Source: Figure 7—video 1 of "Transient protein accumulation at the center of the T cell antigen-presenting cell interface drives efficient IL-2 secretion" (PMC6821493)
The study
The authors image mouse T cells activated by antigen-presenting cells (APCs), and test how the location of signalling adaptor proteins at the contact between the two cells relates to T cell function. They change adaptor location by fusing extra protein domains, and weaken activation by blocking costimulation or removing the kinase Itk.

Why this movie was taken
It is the reference example for the adaptor SLP-76, unmodified and under full stimulus. A live primary 5C.C7 TCR transgenic mouse T cell expressing SLP-76-GFP is filmed with CH27 mouse B cell lymphoma APCs loaded with 10 µM MCC peptide, without costimulation blockade. Only T cells carry GFP. Top: differential interference contrast. Bottom: matching top-down maximum projection of the 3D spinning disk GFP data, in rainbow-like false colour (blue low, red high). Images were acquired every 20 s at 37°C and play at two time points per second, so file frames probably repeat each time point. No clock or scale bar is visible in the supplied frames.

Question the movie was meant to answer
Where is SLP-76-GFP in the T cell before and during contact with an APC, and does its distribution change over time?

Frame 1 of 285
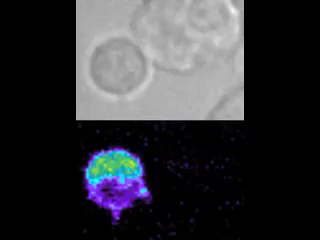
The system is a mouse T cell meeting B lymphoma cells that display the MCC peptide its receptor recognises. In T cells generally, TCR engagement activates the kinases Lck and ZAP-70. ZAP-70 phosphorylates LAT, and SLP-76, a cytosolic adaptor, is then recruited to LAT through Gads. There it helps assemble PLCγ1, Itk and Vav, linking the receptor to calcium signalling and actin remodelling. This movie asks whether and where SLP-76-GFP gathers at the contact, and how long it stays there, under full stimulus.

The T cell does not yet appear to have formed a synapse: it is still round beside a larger, irregular APC or APC cluster, with no broad, flattened interface between them. SLP-76-GFP is already uneven, filling a wide cap over about half the cell and staying low in the other half. Because the signal fills the depth of the cap instead of lining a membrane, it probably marks thick cytoplasm, with the nucleus occupying the dim half; it need not mean signalling. The cell also extends two small protrusions. One, on the side near the APC's edge, holds a small SLP-76-rich spot and could be probing the APC, but touch is not resolved here. The other points away from the APC.

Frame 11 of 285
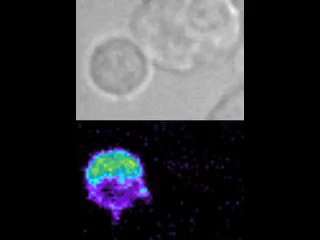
The T cell shows no visible change: its outline, the SLP-76-GFP-rich cap, both protrusions and the small bright spot near the APC's edge all match the first frame down to fine detail. A live T cell at 37°C would be expected to shift its cortex and cytoplasm at least slightly between images 20 s apart, so these frames are probably one time point repeated. The match therefore does not show that the SLP-76 cap or the spot is stable. The T cell is still round with no broad interface, and SLP-76 has not been seen to move toward the APC. The next distinct time point will be the first test of whether the protrusion beside the APC persists or grows into a contact.

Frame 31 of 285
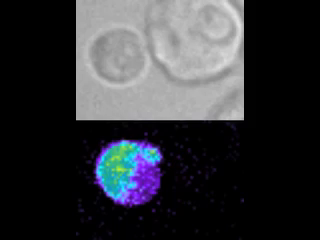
The T cell is now probably making its first small contact with the APC. The earlier protrusions did not persist: both had gone by the next distinct time point, which fits brief probing. The SLP-76-rich cap then lay on the side away from the APC, leaving the dim, probably nuclear, half facing it. The cell may have rolled, or the nucleus and cytoplasm may have shifted inside it. Crawling T cells similarly carry much of their cytoplasm behind the nucleus.

At the following time point, about 20 s later, the cell puts out a new SLP-76-rich bulge where its edge meets the APC, while the rest of the facing side stays dim. Actin-driven protrusion could have carried cytoplasm there, or TCR signalling could be recruiting SLP-76 to LAT. The bulge is no brighter than the rear cytoplasm, so recruitment is not yet shown. Without a broad, bright interface, this is not yet a mature synapse.

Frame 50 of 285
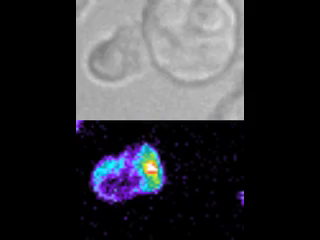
The T cell has now formed a broad synapse with the APC and concentrated SLP-76 near its middle. Within one time step, about 20 s, the small bulge has given way to a wide front spread against the APC and joined by a narrower waist to a rounded rear; the cell, round before, is now about 1.6 times longer than wide. Such rapid spreading is probably driven by actin polymerisation downstream of the TCR, helped by integrin adhesion.

SLP-76 is now enriched across this front and peaks in a compact central patch, brighter than any earlier cytoplasm and reaching the top of the display scale, while the rear has dimmed. A maximum projection does not add up thickness, so this supports real local concentration, probably through Gads binding to phosphorylated LAT. In other 5C.C7 T cells, SLP-76 is likewise most enriched at the interface centre as the tight couple forms (PMC4523204). The broader, weaker front signal could be forward-flowing cytoplasm or SLP-76 already entering the actin-rich lamellum that these cells build behind the interface. The patch extends slightly behind the contact edge, so not all of it need be at the membrane. The dim, rimmed region in the rear is probably the nucleus, displaced away from the APC.

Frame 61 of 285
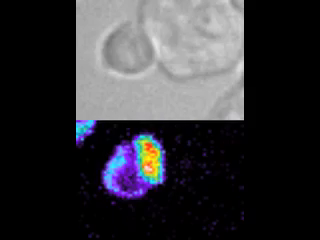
The T cell has consolidated its synapse, and SLP-76 now fills a deep zone behind most of the contact instead of peaking in one central patch. In about 20 s the strongly labelled area nearly doubles and shows at least two local maxima; the brightest is smaller and no brighter than before, although the earlier patch was at the top of the display scale. More SLP-76 is therefore probably being held at the front, perhaps as TCR and LAT activation spreads, though redistribution from the first patch and inflow of cytoplasm could contribute.

The zone reaches back from the contact by about a third of the cell's pre-contact diameter, deeper than a membrane layer would look if seen edge-on. In other 5C.C7 T cells, SLP-76 moves from the interface centre into a wide, actin-associated lamellum extending several micrometres into the cell within a minute of coupling (PMC4523204), and this zone probably shows that shift. Actin is not labelled here, and a tilted interface could add to the depth. The zone's overlap with the APC is not good evidence that the front wraps it, because the DIC and GFP images are offset by several pixels.

The front has stayed against the APC while the rear has moved up behind it, shortening the cell and erasing the long waist. Actomyosin contraction may be pulling the body, with its dim, probably nuclear region, toward an adhesive contact.

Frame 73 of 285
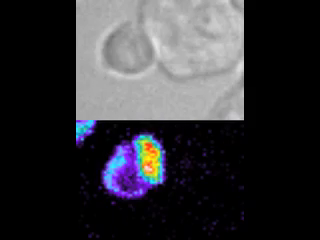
The T cell and its synapse show no visible change: the cell outline, the broad SLP-76 zone, its local maxima and the dim, probably nuclear region all match the previous frame down to single pixels. SLP-76 at a live synapse would be expected to shift at least slightly in 20 s, so this is almost certainly the same time point repeated. The match therefore cannot show that SLP-76 is stably held at the interface, nor that TCR signalling is sustained.

The next distinct time point will be the first test of whether this broad accumulation persists, gathers again toward the centre or begins to disperse.

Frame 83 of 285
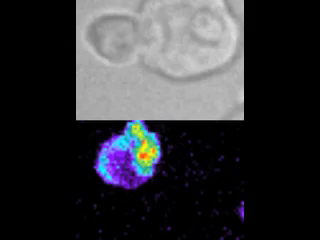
The T cell is holding its synapse, but SLP-76 is beginning to disperse from it. Over one time step, the deep, strong zone keeps roughly its depth but becomes patchier and weaker: its brightest maximum is lost and only small peaks remain near the middle. The rear cytoplasm is slightly brighter and the whole-cell signal has not fallen, so photobleaching is unlikely; some SLP-76 may have left LAT complexes and returned to the cytosol. In activated T cells, LAT and SLP-76 can be internalised from signalling clusters in a process that depends on c-Cbl and ubiquitin (PMC7034843), and dephosphorylation can dismantle them too, but none of this is resolved here.

The T cell's front now appears as a granular region between its rounded body and the APC, joined to the body by a neck, and the APC has also changed shape. Spreading or tilting of the interface could therefore also contribute to the patchiness. A new SLP-76-containing lobe, continuous with the front, runs along the APC's edge and is cut off by the edge of the view, so its full length is unknown. It is probably an actin-driven extension of the synapse. A second GFP-positive T cell overlapping it is less likely, since the one nearby at the previous time point lay most of a cell diameter away.

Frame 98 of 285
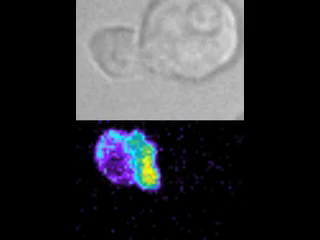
The T cell is keeping its synapse but reshaping it, with SLP-76 still enriched across the front at a lower peak level. Over one time step, the last strongest maxima fade and the patchy zone becomes a shallower, elongated band along the APC-facing side, about two-thirds as deep as before. Its peak has shifted from near the middle toward the end opposite the former lobe, where the front extends past the cell body. This fits a shifting balance of LAT-complex assembly and breakdown, probably with actin moving the front and thinning the sheet behind it, though rotation could contribute. The rear cytoplasm has not brightened, so release to the cytosol is less supported here; the whole-cell signal is nearly unchanged, so photobleaching explains little of the loss.

The lobe has shrunk to a dimmer shoulder continuous with the front, which favours a retracting extension of this T cell over a second cell. The APC has rounded beside a cleft, so part of the contact may have peeled away; the DIC and GFP outlines are offset, preventing a precise match.

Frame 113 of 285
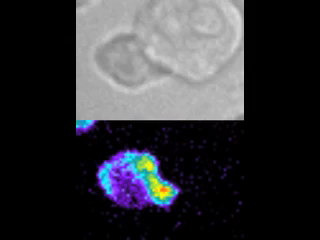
The T cell is re-spreading along the APC and concentrating SLP-76 again, now toward the two ends of the synapse. Over probably one time step, its front bends into a concave cup that follows the APC's rounded edge and draws out into a pointed tip, while the cell body shifts along the APC and the earlier cleft is replaced by close apposition. Actin polymerisation is probably driving the tip, with integrins holding it, though APC deformation may also shape the cup.

SLP-76 peaks more strongly at the base of the tip, with a weaker second maximum at the opposite shoulder and a band joining them. Newly engaged TCRs could be building fresh LAT complexes there, but redistribution or a more edge-on view could also contribute. The dim, probably nuclear region stays behind the front.

This rebound means that the dispersal noted at frame 83 was not a steady, one-way loss. A separate GFP-positive T cell reappears away from the contact, further favouring the lobe as part of this cell.

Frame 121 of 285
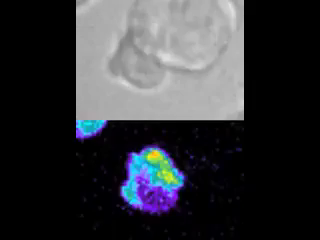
The T cell is keeping its synapse while changing which part of it holds most SLP-76. Over probably one time step, the strong peak at the base of the pointed tip has given way to weaker, patchy signal, while the opposite end now holds the brightest spot, and a moderate band still joins the two. LAT complexes may be breaking down at one end and assembling at the other, although cell rotation or movement of existing SLP-76 could produce the same reversal.

The tip has largely withdrawn and the cup has become a straighter, slightly bulging front, so that extension was short-lived. The cell now draws out along the other flank of the APC, probably by actin-driven spreading. The APC has shifted too, and may be pulling or turning its partner.

The dim, probably nuclear region lies away from the front, beside a cytoplasm-filled bulge at the rear. That bulge is slightly brighter than the earlier rear rim, probably from displaced cytoplasm.

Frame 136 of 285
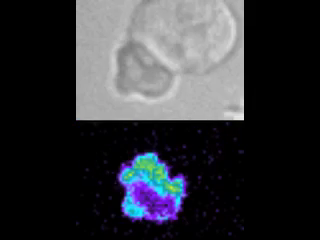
The T cell is holding a broad synapse, but SLP-76 is now spread more evenly and less intensely across it. Over one time step, the strong peak at one end has been lost, leaving a moderate band across the APC-facing side with small maxima toward both ends. About 2 minutes after the synapse formed, this band is no brighter than the cytoplasmic cap was before contact, so much of it could be cytoplasm gathered in front of the nucleus; clustered LAT complexes may have broken down or dispersed along the interface. Because the rear cytoplasm has not brightened, release to the cytosol is not shown.

The T cell has become broader and more angular, lying flat against a smoother, rounder APC. The draw-out along the APC's flank has been lost, and the front has become lobed, with a notch near one end, probably through local actin protrusion and retraction. One lobe lies toward the free flank, so its SLP-76 need not be at the contact.

The dim, probably nuclear region now runs parallel to the interface behind the SLP-76 band, and the rear cytoplasmic bulge persists. The cell thus stays polarised toward the APC even as its strongest SLP-76 accumulations come and go.

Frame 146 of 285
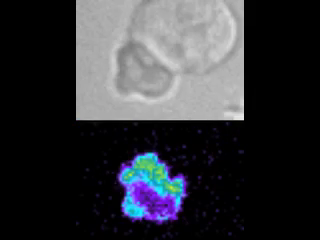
The T cell and its synapse show no visible change: the lobed front, the notch, the moderate SLP-76 band with its small maxima, the dim, probably nuclear region and the APC's outline all match the previous frame down to fine detail. Earlier in this contact, the T cell's shape and SLP-76 peaks changed clearly from one time point to the next, so this is almost certainly the same image repeated and not a synapse that has settled. It therefore cannot show whether the even, weaker SLP-76 distribution is being maintained by continuing LAT-complex turnover or is a brief stage between peaks. The next distinct time point will test whether SLP-76 gathers again or declines further.

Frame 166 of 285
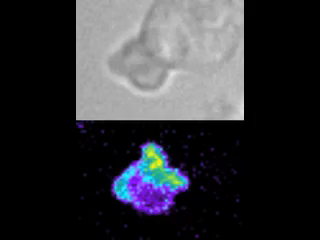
The T cell is gathering SLP-76 at its synapse again, so the even, weaker distribution seen before was a brief stage and not the start of a steady decline. Over two time steps, about 40 s, SLP-76 first peaks in a broad patch toward one end of the front. The opposite lobe then extends along the APC and takes over the strongest signal, while the first patch narrows and dims slightly but stays enriched. The rebound is modest: the peak is only slightly brighter than the cytoplasmic cap was before contact, and well below the early patch.

The lobe probably grows by actin polymerisation and may engage new peptide-MHC, building fresh LAT–SLP-76 complexes. Cytoplasm carried in with the lobe, redistribution within the synapse or a changed view of a tilted interface could also contribute. The notch between the two ends has opened into a concave front that appears to cradle the APC, which is itself changing shape and may help mould it.

The dim, probably nuclear region and the cytoplasm-filled bulge stay behind the front. The cell thus remains polarised while SLP-76 shifts between ends, as it did earlier with the pointed tip.

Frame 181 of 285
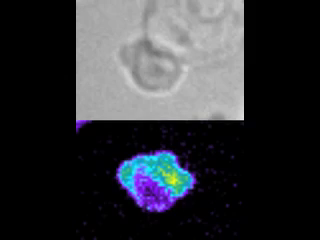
The T cell is pulling in the lobe it had just extended along the APC, and its strongest SLP-76 accumulation moves back toward the opposite end of the synapse. Over probably one time step, the lobe shortens to a blunt shoulder and falls to moderate SLP-76. The other end now holds a single compact peak, about as bright as the lobe's peak was but covering less area. LAT complexes in the retracting lobe may be breaking down while others persist or assemble opposite, although SLP-76 carried inward by actin flow, or rotation of the cell, could give the same shift. The peak lies slightly behind the front edge, so not all of it need be at the membrane.

The cell body has become rounder and the cradling front flatter. A bright boundary now lies beside the APC, which has itself changed shape; part of the contact may have loosened, but detachment is not resolved. The dim, probably nuclear region stays behind the front, and the cytoplasm-filled bulge beside it has not clearly brightened, so net release of SLP-76 to the cytosol is not shown.

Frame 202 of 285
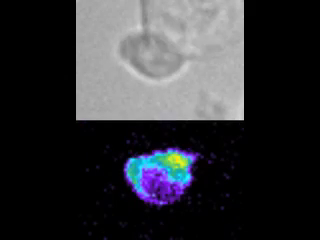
The T cell is tightening its hold on the APC and broadening its SLP-76 accumulation, now directly at the synapse's front edge. Over one time step, about 20 s, the compact peak that lay slightly behind the front gives way to a broader patch, about as bright at its maximum, close to the APC-facing edge and beside a short, dim pointed protrusion. Renewed TCR signalling may be assembling more LAT–SLP-76 complexes there. However, the front and the dim, probably nuclear region have changed orientation together and the cell's projected area has shrunk by about a fifth, so rotation or compaction could have gathered the existing signal or turned it more edge-on.

The bright boundary beside the APC has largely gone, and the T cell body is now flattened and pressed up against its partner. The loosening suspected at frame 181 was therefore at most partial and brief. The rear-side cytoplasmic bulge has narrowed without dimming, so depletion of the cytosolic pool is not shown. SLP-76 thus remains concentrated toward the APC, but in a patch that keeps shifting and changing size.

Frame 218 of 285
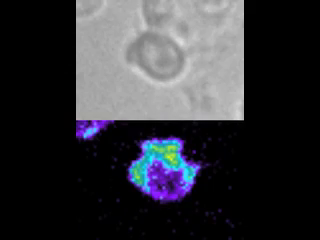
The T cell is pushing a broad, blunt lobe out of its synapse front while its SLP-76 becomes less concentrated. The lobe overlaps the outline of the cell it touches, probably the APC, so it may be wrapping over or indenting its partner, probably by actin polymerisation. Because several neighbours change at once and another GFP-positive T cell appears, focus or field position may have shifted, which leaves the speed of extension uncertain.

The strong patch at the front edge gives way to weaker maxima within the lobe and at its base, behind a dim outer rim. Some of this SLP-76 is therefore probably in cytoplasm carried forward, with LAT complexes partly broken down or spread out. The cytoplasmic bulge beside the dim, probably nuclear region brightens, giving the clearest hint so far of SLP-76 returning to the cytosol, although cytoplasm squeezed there or cell rotation could also explain it. The cell stays polarised, with that nuclear region at the rear.

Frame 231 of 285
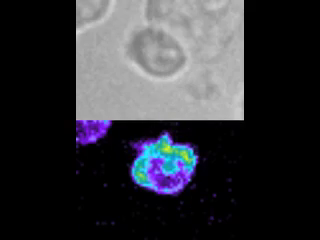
The T cell is withdrawing the blunt lobe it had pushed over its partner and spreading its front into a wider, flatter interface, with SLP-76 still enriched there. Over probably one time step, about 20 s, the lobe shortens to a small pointed protrusion and the opposite shoulder fills out. Local actin disassembly or contraction probably pulls the lobe in while polymerisation widens the front, although rotation or movement of the neighbouring APCs could contribute.

SLP-76 now has two maxima, at the protrusion's base and along the filled-out shoulder, about as bright as before. LAT complexes may therefore be redistributing rather than being rebuilt. The rear-side cytoplasmic bulge has not brightened further, which gives no added support to the release into the cytosol suggested at frame 218.

A rounded patch of moderate SLP-76 now extends into the dim, probably nuclear region. Cytoplasm may be indenting the nucleus, perhaps around the centrosome, which faces the APC in mature synapses, or it may simply lie above or below the nucleus in this projection.

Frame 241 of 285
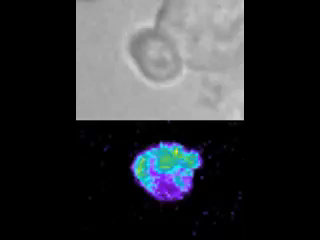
The T cell is keeping its contact, but SLP-76 is now less sharply concentrated at it. Over probably one time step, the pointed protrusion is withdrawn and a small, blunt lobe pushes out at the other end of the front, toward the APC cluster. Local actin disassembly and regrowth probably drive this swap, though rotation could contribute.

SLP-76's two maxima shrink to a tiny spot near the lobe's base within a broad, moderate zone; the lobe itself holds only moderate signal. The cytoplasmic bulge beside the nucleus is now about as bright as most of the front. LAT complexes may therefore be dispersing, but the bulge has not clearly brightened, so net release to the cytosol is not shown.

The rounded patch has grown and merged with the front, while the dim, probably nuclear region is confined further to the rear. This favours a deep pocket of cytoplasm behind the synapse, perhaps around the centrosome, although a tilted interface seen more face-on could look similar.

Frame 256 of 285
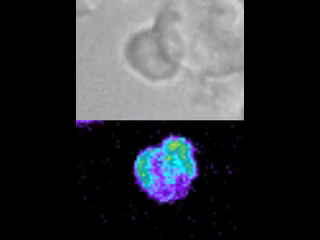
The T cell is still in contact with the APC cluster and is reshaping its front again, with its strongest SLP-76 now in a broad, rounded lobe. Over probably one time step, the small side lobe is lost and this larger one bulges out nearby, separated from the cytoplasmic bulge by a notch. Actin-driven protrusion probably forms it, though rotation could have swung the existing front round. A curved boundary now crosses the T cell–APC overlap, so the lobe may be spreading over the APC, or the APC may be pressing into the T cell.

SLP-76 loses its tiny maximum but forms a wider, weaker patch in the lobe, with moderate signal along the adjoining flank. Some LAT–SLP-76 complexes may persist there, although inflowing cytoplasm could look similar. The cytoplasmic bulge has not brightened, so release to the cytosol remains unsupported.

The deep pocket suspected at frame 241 has become weaker and patchier, which favours passing cytoplasm or a changed view over a lasting structure around the centrosome.

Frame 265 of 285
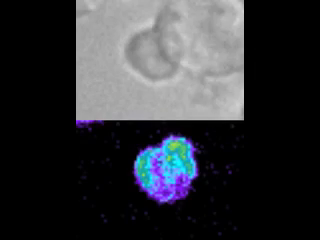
The T cell and its contact show no visible change: the SLP-76-rich lobe, the notch beside it, the moderate signal along the adjoining flank, the cytoplasmic bulge and the curved boundary across the T cell–APC overlap all match the previous frame down to single pixels. This cell's front and SLP-76 maxima have shifted at nearly every distinct time point since the synapse formed, so this is almost certainly the same image repeated and not a synapse that has come to rest.

The match therefore cannot show that the lobe is stably attached to the APC, or that its SLP-76 is held there by LAT complexes instead of being carried in with cytoplasm. The next distinct time point can help: SLP-76 that stays concentrated after the lobe withdraws would favour binding at the interface, whereas signal that falls away with the lobe would fit cytoplasm flowing in and out, though LAT-complex breakdown could look the same.

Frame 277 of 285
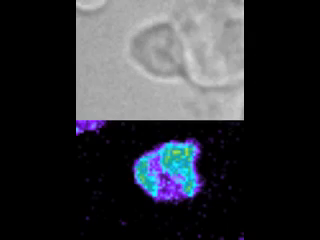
The T cell has drawn its rounded lobe into a broad, concave front that follows the APC's rounded edge, and SLP-76 stays modestly enriched there. Over one time step, the notch fills and the front widens into two corners, probably through actin remodelling, though APC rounding or T cell rotation could contribute. A bright boundary now separates much of the two outlines; it could mark partial loosening or a focus change, while one corner still appears to touch the APC.

The lobe's SLP-76 patch shrinks to small maxima slightly behind the front, and a weaker maximum appears at the opposite corner. Persistence after the lobe's withdrawal leaves room for some LAT binding, but the front is now slightly dimmer than the cytoplasmic cap was before contact, and the rear cytoplasmic bulge, little changed, is almost as bright. Cytoplasm lying in front of the nucleus could therefore explain most of the signal.

The deep pocket beside the dim, probably nuclear region is more even again, so its weakening at frame 256 was not lasting.

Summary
A T cell that recognises peptide on an APC normally phosphorylates LAT, which recruits SLP-76 through Gads and links the receptor to calcium signalling and actin. The movie holds 19 time points 20 s apart, each repeated for 15 file frames, and covers 6 minutes.

The round T cell first carried SLP-76 in a cytoplasmic cap beside a dim, probably nuclear region (frame 1). It probably touched the APC at about 40 s (frame 31) and spread a broad front by 60 s (frame 50), with SLP-76 peaking centrally at the top of the display scale. By 80 s SLP-76 filled a deep zone behind most of the contact, its largest accumulation (frames 61–73). Dispersal began by 100 s (frame 83).

From then on the cell kept its contact but repeatedly extended and withdrew lobes, probably through actin. SLP-76 partly re-accumulated at about 140, 220 and 260 s (frames 113, 166, 202), then became less concentrated from about 280 s (frame 218). By the end, enrichment was modest and cytoplasm behind the nucleus was almost as bright as the front (frame 277).

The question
The movie answers this largely. Before contact, SLP-76-GFP is uneven but probably cytoplasmic (frames 1–31), lying away from the APC just before touch. Contact redistributes it to the interface: a central patch (frame 50), then a broad zone reaching about a third of the pre-contact cell diameter into the cell (frames 61–73). This matches other 5C.C7 T cells, where SLP-76 peaks at the interface centre at coupling, moves into a deep actin-associated lamellum within a minute, and largely leaves that pattern after about three minutes (PMC4523204). Its distribution clearly changes afterwards, becoming weaker and patchier (frame 83), shifting between ends (frames 113–181), partly rebounding (frame 202) and ending only modestly enriched (frame 277).

SLP-76 clearly exceeds its brightest pre-contact cytoplasm only from 60 to about 160 s (frames 50–121). Later maxima are similar to, or only slightly above, the pre-contact cap, so displaced cytoplasm could explain much of them. Whole-cell signal does not fall over the movie, so photobleaching does not explain the decline. Exact position within the interface is less certain, because this is a top-down projection of a turning cell and the DIC and GFP images are offset. Membrane-bound SLP-76 is not separated from nearby cytoplasm, and only one cell is followed.

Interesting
1. SLP-76 peaks often move with front lobes (frames 113, 121, 166, 181). Local protrusion may engage new peptide-MHC and rebuild LAT complexes, or simply carry cytoplasm; the second is harder to exclude for the later, weaker peaks. The association is fairly clear, its cause uncertain. Imaging SLP-76 with LAT, an actin reporter and a cytosolic marker, with and without Arp2/3 inhibition, would test it.

2. A SLP-76-containing bulge persists on the far side of the nucleus from about frame 121 and nearly matches the front at frame 277. It could be displaced cytoplasm, a late uropod, or a reservoir refilled as complexes disassemble. Uropods in 5C.C7 T cells are largely limited to the first minute of coupling (PMC4523204), so I favour displaced cytoplasm, with low confidence. Photoactivating SLP-76 at the synapse would show whether it reaches the bulge; a cytosolic marker would show whether the bulge is specific.

3. A deep SLP-76-containing pocket appears beside the nucleus (frames 231–241), weakens at frame 256 and is more even at frame 277. It may surround the centrosome or be a projection effect; confidence is low. Co-imaging the centrosome and nucleus and examining single optical sections would distinguish these.

